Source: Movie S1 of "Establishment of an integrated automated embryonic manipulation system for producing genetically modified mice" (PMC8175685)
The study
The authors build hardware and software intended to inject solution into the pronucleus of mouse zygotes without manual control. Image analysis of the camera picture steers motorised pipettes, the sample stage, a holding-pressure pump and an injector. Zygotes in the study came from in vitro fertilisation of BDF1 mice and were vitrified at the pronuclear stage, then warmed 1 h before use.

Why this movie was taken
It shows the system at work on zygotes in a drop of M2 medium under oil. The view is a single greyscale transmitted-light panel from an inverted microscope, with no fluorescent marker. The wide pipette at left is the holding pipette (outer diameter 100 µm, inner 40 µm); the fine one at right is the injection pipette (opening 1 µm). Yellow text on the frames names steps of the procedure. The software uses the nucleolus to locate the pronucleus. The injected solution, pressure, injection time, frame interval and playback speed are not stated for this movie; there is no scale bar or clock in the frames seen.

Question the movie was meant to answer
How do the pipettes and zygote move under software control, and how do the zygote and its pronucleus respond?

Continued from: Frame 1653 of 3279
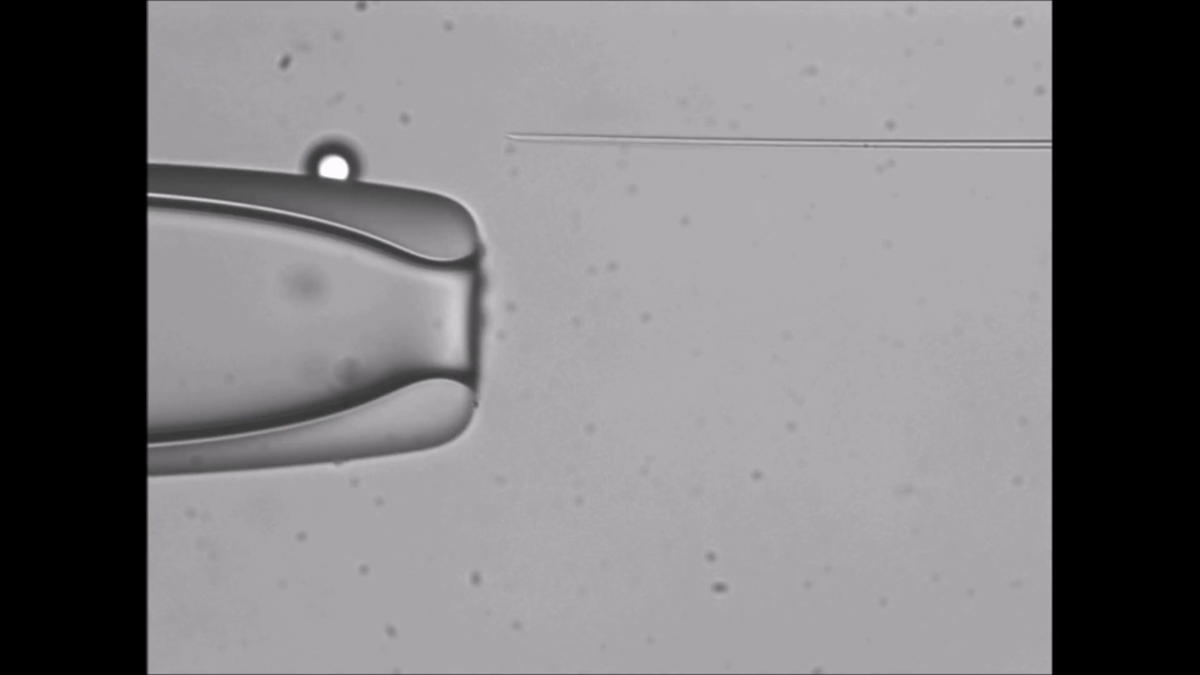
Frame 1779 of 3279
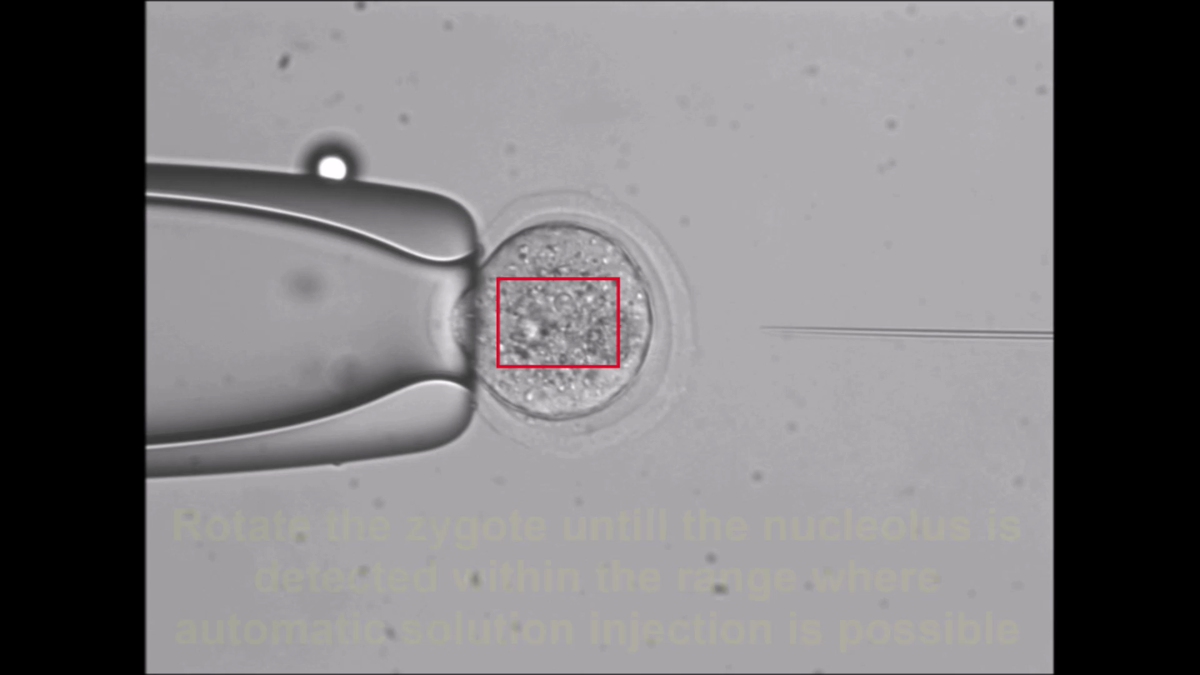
A zygote is again gripped by suction, now to be turned until a pronucleus lies where the needle can reach it. A title card interrupts the sequence, so its capture is not seen. It resembles the second zygote before rotation and may be that cell shown again.

The zona and a small cap of egg bulge into the pipette mouth, while the perivitelline space is wider on the needle side. That fits suction pulling a compliant cortex, and the egg behind it, toward the glass. The rest of the outline is round and sharp, with no sign of rupture.

Small refractile vesicles crowd the cytoplasm. A bright body nearer the pipette is only a weak nucleolus candidate, since no pronuclear envelope or smooth nucleoplasm surrounds it. The box over the central cytoplasm probably marks the allowed injection range. The pronuclei may lie above or below focus, and turning the whole cell could bring one into the needle's plane. No rotation has yet been seen here, and the needle waits outside the zona.

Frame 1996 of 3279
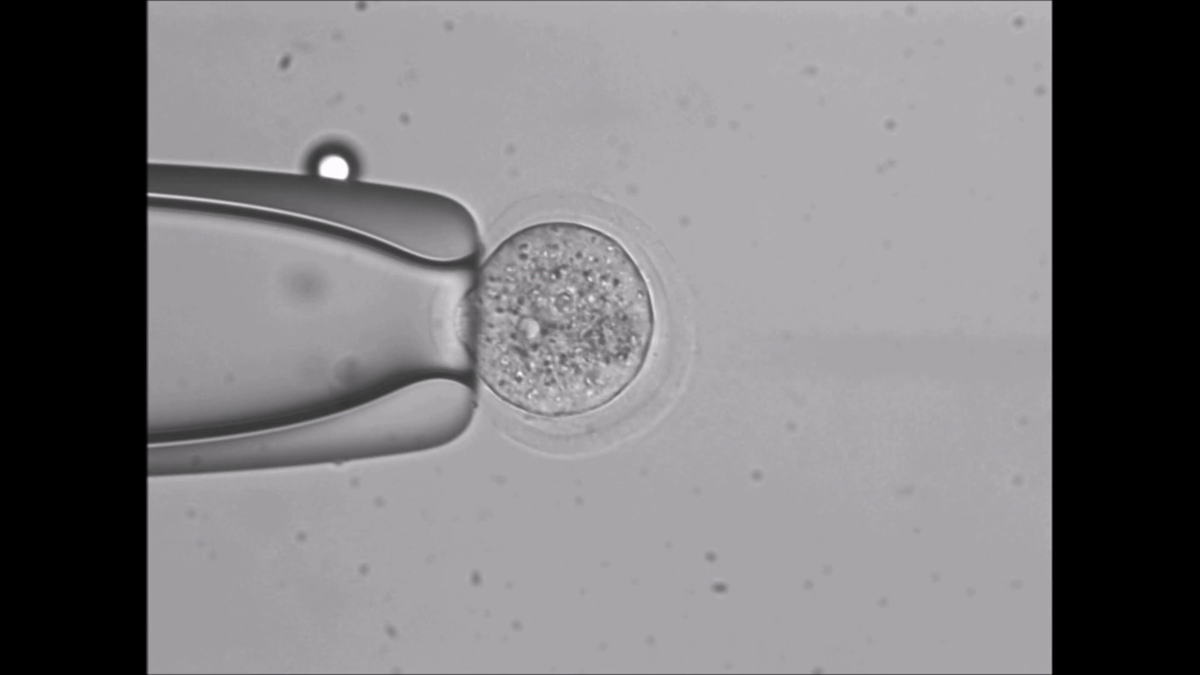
The zygote has not turned yet. It stays gripped with the same zona bulge and small cap of egg in the pipette mouth, but the picture is held as a still for most of the interval, so this says nothing about how steady the cell is. When motion resumes, the plane of focus shifts within the egg. The egg's edge becomes thinner and crisper, and the body nearer the pipette, still in the same place, resolves into a smooth, clear sphere. That strengthens it as a candidate nucleolus, although a vacuole remains possible without a visible pronuclear envelope.

A small ring near the centre and a dark granular patch on the needle side also sharpen; the patch could be crowded organelles or the polar body lying over the egg. The same features, in the same places, appear in the second zygote just before its first turn, so this is that cell shown again.

The needle fades to a faint, broad band while the holding pipette barely changes, so it has probably moved out of plane in preparation for turning the egg. No contact with the zona is visible.

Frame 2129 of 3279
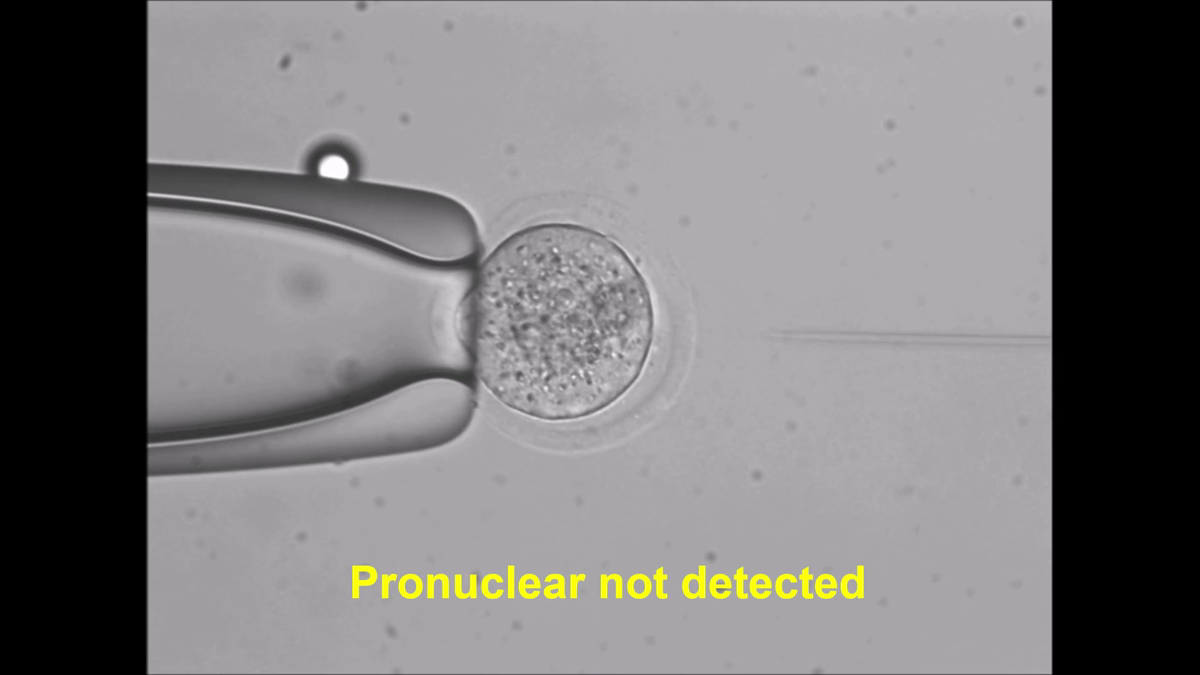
The zygote has now turned a little against the pipette mouth. The order matches the earlier rotation of the second zygote, which strengthens the case that this is the same turn replayed. Suction eases first, and the zona bulge and its cap of egg slip nearly out of the mouth while the defocused needle sits low beside the cell. By the time the needle is back in focus, the dark granular patch has moved up the needle side and the clear sphere has faded. The needle probably rolled the zona and the egg turned with it, although the push itself is not seen.

Suction then draws the bulge back over a longer period and the egg stays round, so cortex and zona again recover from the load. Later, the cytoplasmic detail and needle shift in sharpness without a matching turn, probably a focal search for nucleoli. The central ring persists, but no pronuclear envelope is visible, consistent with the caption's failed detection. The sphere may simply lie out of focus.

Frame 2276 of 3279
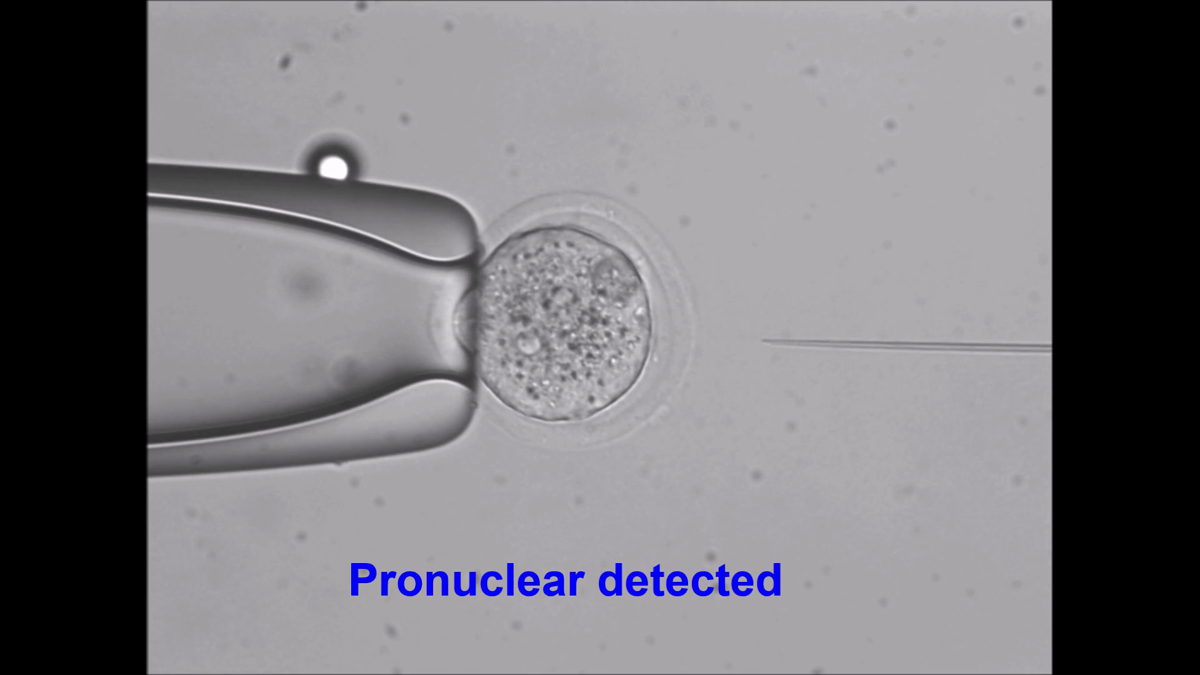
The zygote is turned a second time, and a smooth, clear sphere comes into focus in the half nearer the holding pipette, giving the software a nucleolus candidate. The bulge of zona and egg first slips out of the mouth as suction eases. The defocused needle now reaches the edge of the zona below the cell's centre, consistent with an off-centre push, though the contact lies out of focus. The sphere is already visible then, and the patch higher on the needle side has become a distinct oval, so the main change comes with the turn, not the later holding.

Suction then draws the zona and cap of egg back in more slowly while the sphere stays put and the outline remains round. The detection caption follows this re-gripping and a slight refocus. This matches the second zygote's successful turn, reinforcing the replay interpretation. No pronuclear envelope is clear around the sphere, so a vacuole remains possible, and the oval could be a pronucleus or an overlapping polar body.

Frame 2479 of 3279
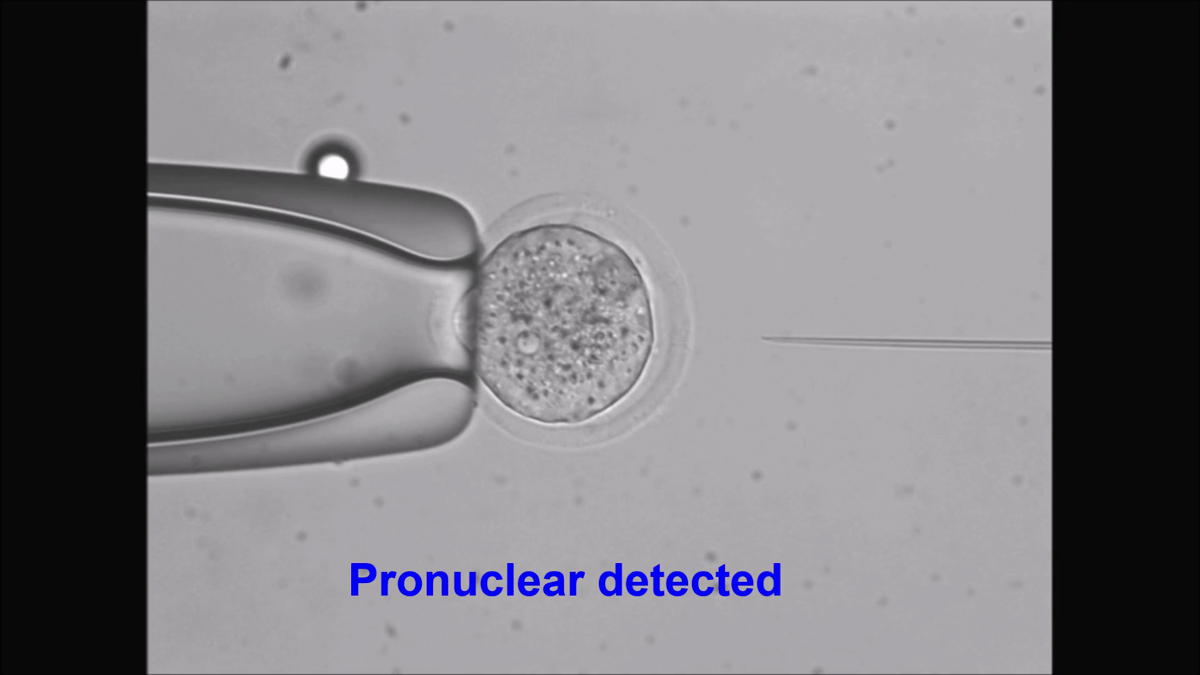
The zygote takes the needle and keeps its shape, and every stage repeats the second zygote's injection, so this is the same event shown again and not a separate test of survival. Zona and egg surface are pressed in together, the zona recovers, and the egg surface then dents a second time. While the shaft still lies deep at the clear sphere, that surface has almost rounded up again. A deep needle with so little dent favours a membrane that has broken and slid back along the glass; a narrow unbroken sleeve remains possible. The needle retracts partway only after this recovery.

The sphere is pushed a few micrometres toward the holding pipette by the thrust and then returns. Its rim looks crisper, but it is no larger. Granules around it spread slightly outward while the needle is held still, as injected fluid would cause. No smooth area or clear envelope appears, so entry into the pronucleus itself remains unproven.

Withdrawal draws the surface into a slight point, probably because membrane or cortex clings to the shaft, and a faint corner remains. No leak, collapse or trailing nuclear strand is visible.

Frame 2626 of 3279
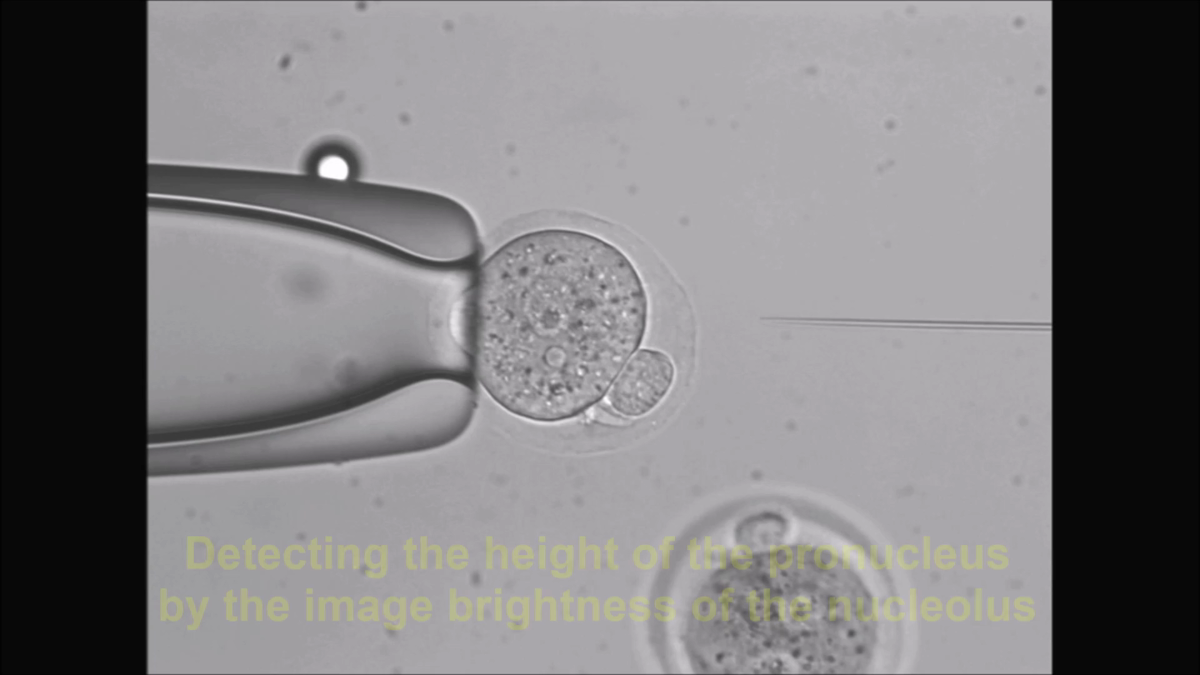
The second zygote's intact outline does not change before its replay ends, and a different zygote is now held by its zona so that the depth of its pronucleus can be measured. This cell carries a granular polar body beside the egg on the needle side, two nucleolus candidates and a neighbour below, so it is probably the first zygote shown again before injection. Small fragments by the polar body may be remnants of the first polar body, which often degenerates in mice.

A ring near the centre and a smooth sphere below it could be one nucleolus precursor body from each pronucleus, though no envelope is clear around either. These compact bodies bend light more than the nucleoplasm, so each acts as a tiny lens whose brightness shifts through focus. That could tell the software its height, so the needle does not pass above or below the pronucleus. No focal sweep is seen yet, and the needle waits outside. The neighbour's softer outline suggests it lies at another height.

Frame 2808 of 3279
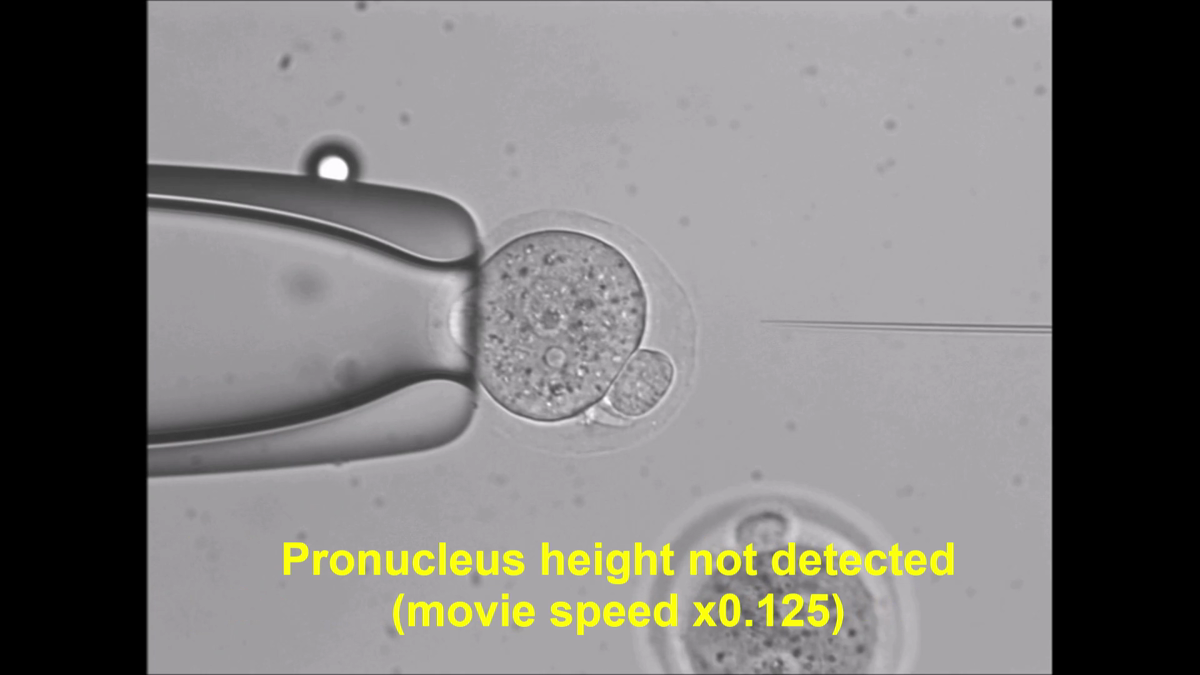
The zygote shows no change because the picture is held as a still for almost all of this interval, so the fixed zona bulge, round egg and polar body say nothing about tolerance of suction. Motion resumes only at the end, marked as slowed eightfold. The caption now says the height of the pronucleus has not been detected, which describes the software's measurement and does not mean the cell lacks a pronucleus.

Both nucleolus candidates keep their size and place, but they differ from each other: the central one looks darker inside, the lower one clearer. A dense, lens-like nucleolus can look dark or bright depending on which side of focus it lies, so they may sit at different depths, as could happen with two separate pronuclei. Differences in size or in the overlying granules could explain this too. No focal sweep is visible yet to decide between these, and the needle still waits outside the zona.

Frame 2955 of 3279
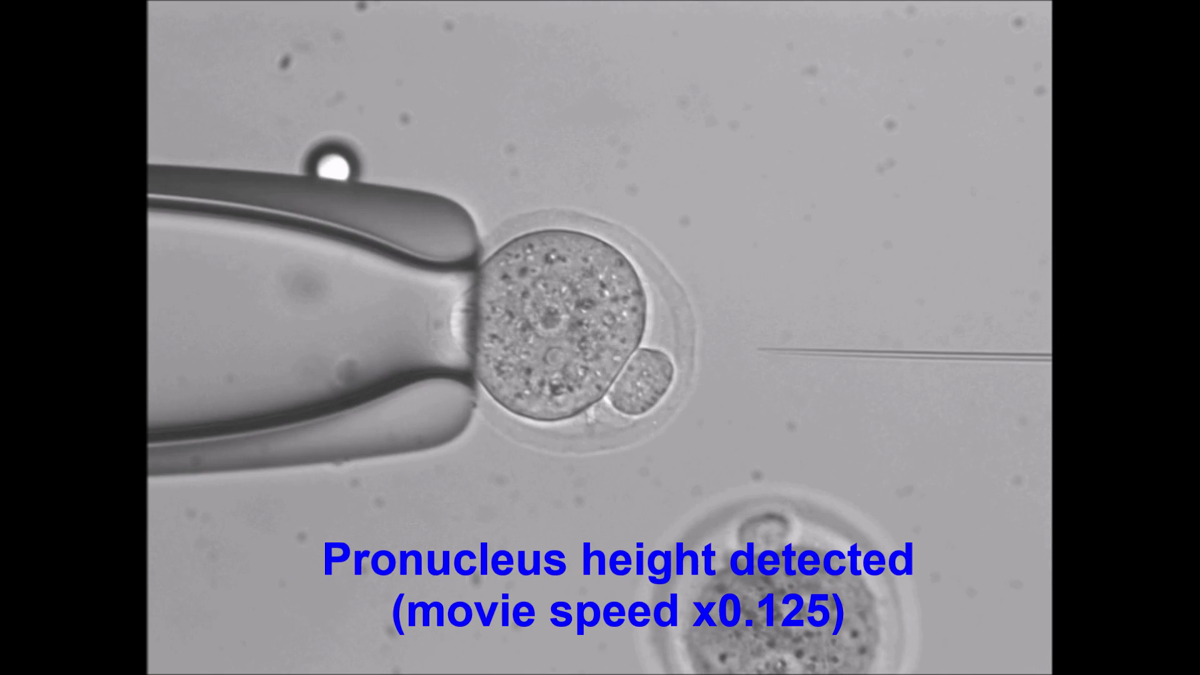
The zygote keeps still while the focal plane shifts within it, and its lower nucleolus candidate is probably the one used to set the needle's height. For most of the interval nothing inside the egg changes. Late on, the smooth sphere fades to a faint outline without moving, the zona's borders sharpen and the caption reports the height as detected. The granules, polar body and egg outline keep their places, so the cell has been refocused, not turned, and the nucleolus has not dissolved.

A clear, compact nucleolus bends light without absorbing much, so its edge should be faintest when focus passes near its middle; the fading may mark that depth, although focus moving away from it is also possible. The central ring keeps its contrast, which supports the two candidates lying at different depths or differing optically.

The needle moved before this refocus, blurring and then sharpening in line with the lower sphere. It still waits outside the zona, and no pronuclear envelope is clear.

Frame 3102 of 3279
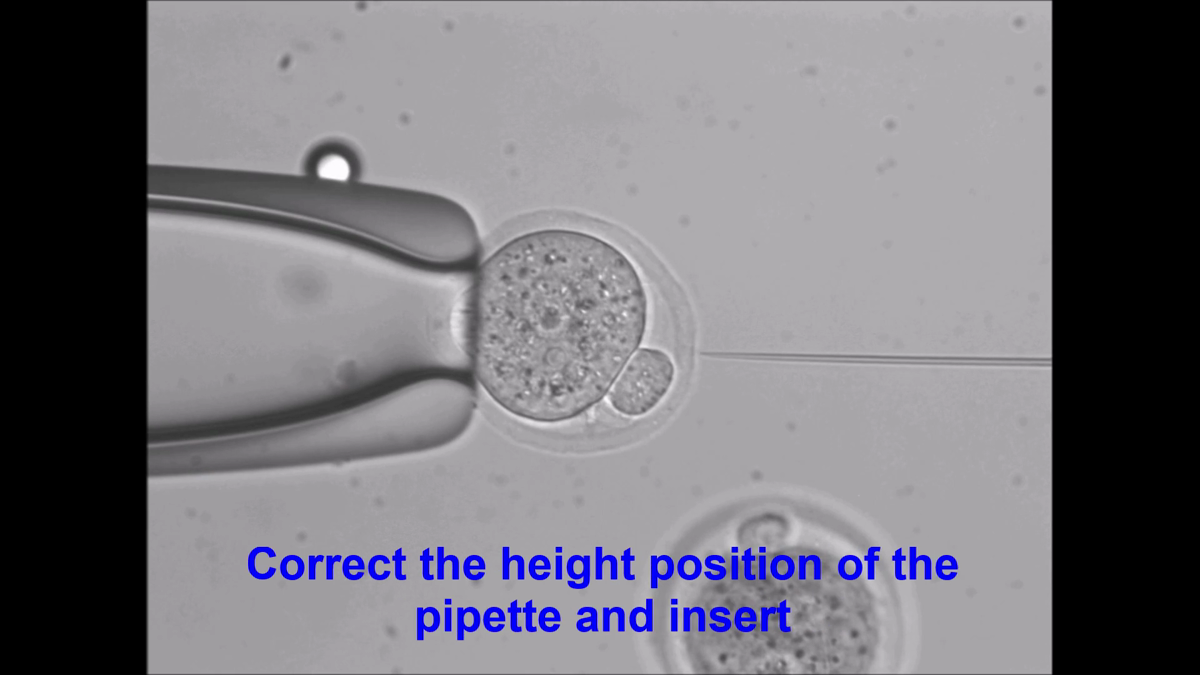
The zygote is still unloaded by the needle, which creeps up at a steady, slowed-down pace until its tip lies at or just short of the outer zona, level with the lower nucleolus candidate. The zona keeps its curve with no dent, and the egg, polar body and granules stay in place, so even if the tip has touched, it has not yet pushed hard enough to deform this elastic shell. The lower sphere remains faint and both candidates hold their positions, so the cell has neither turned nor been refocused noticeably.

The caption says the pipette's height is being corrected, but a height change is hard to see apart from the advance. Matching depth matters because a tip aligned only in the image plane could pass above or below the pronucleus. The path also runs close to the top of the polar body, which has its own membrane and could be grazed. No piercing, nor any pronuclear response, is visible yet.

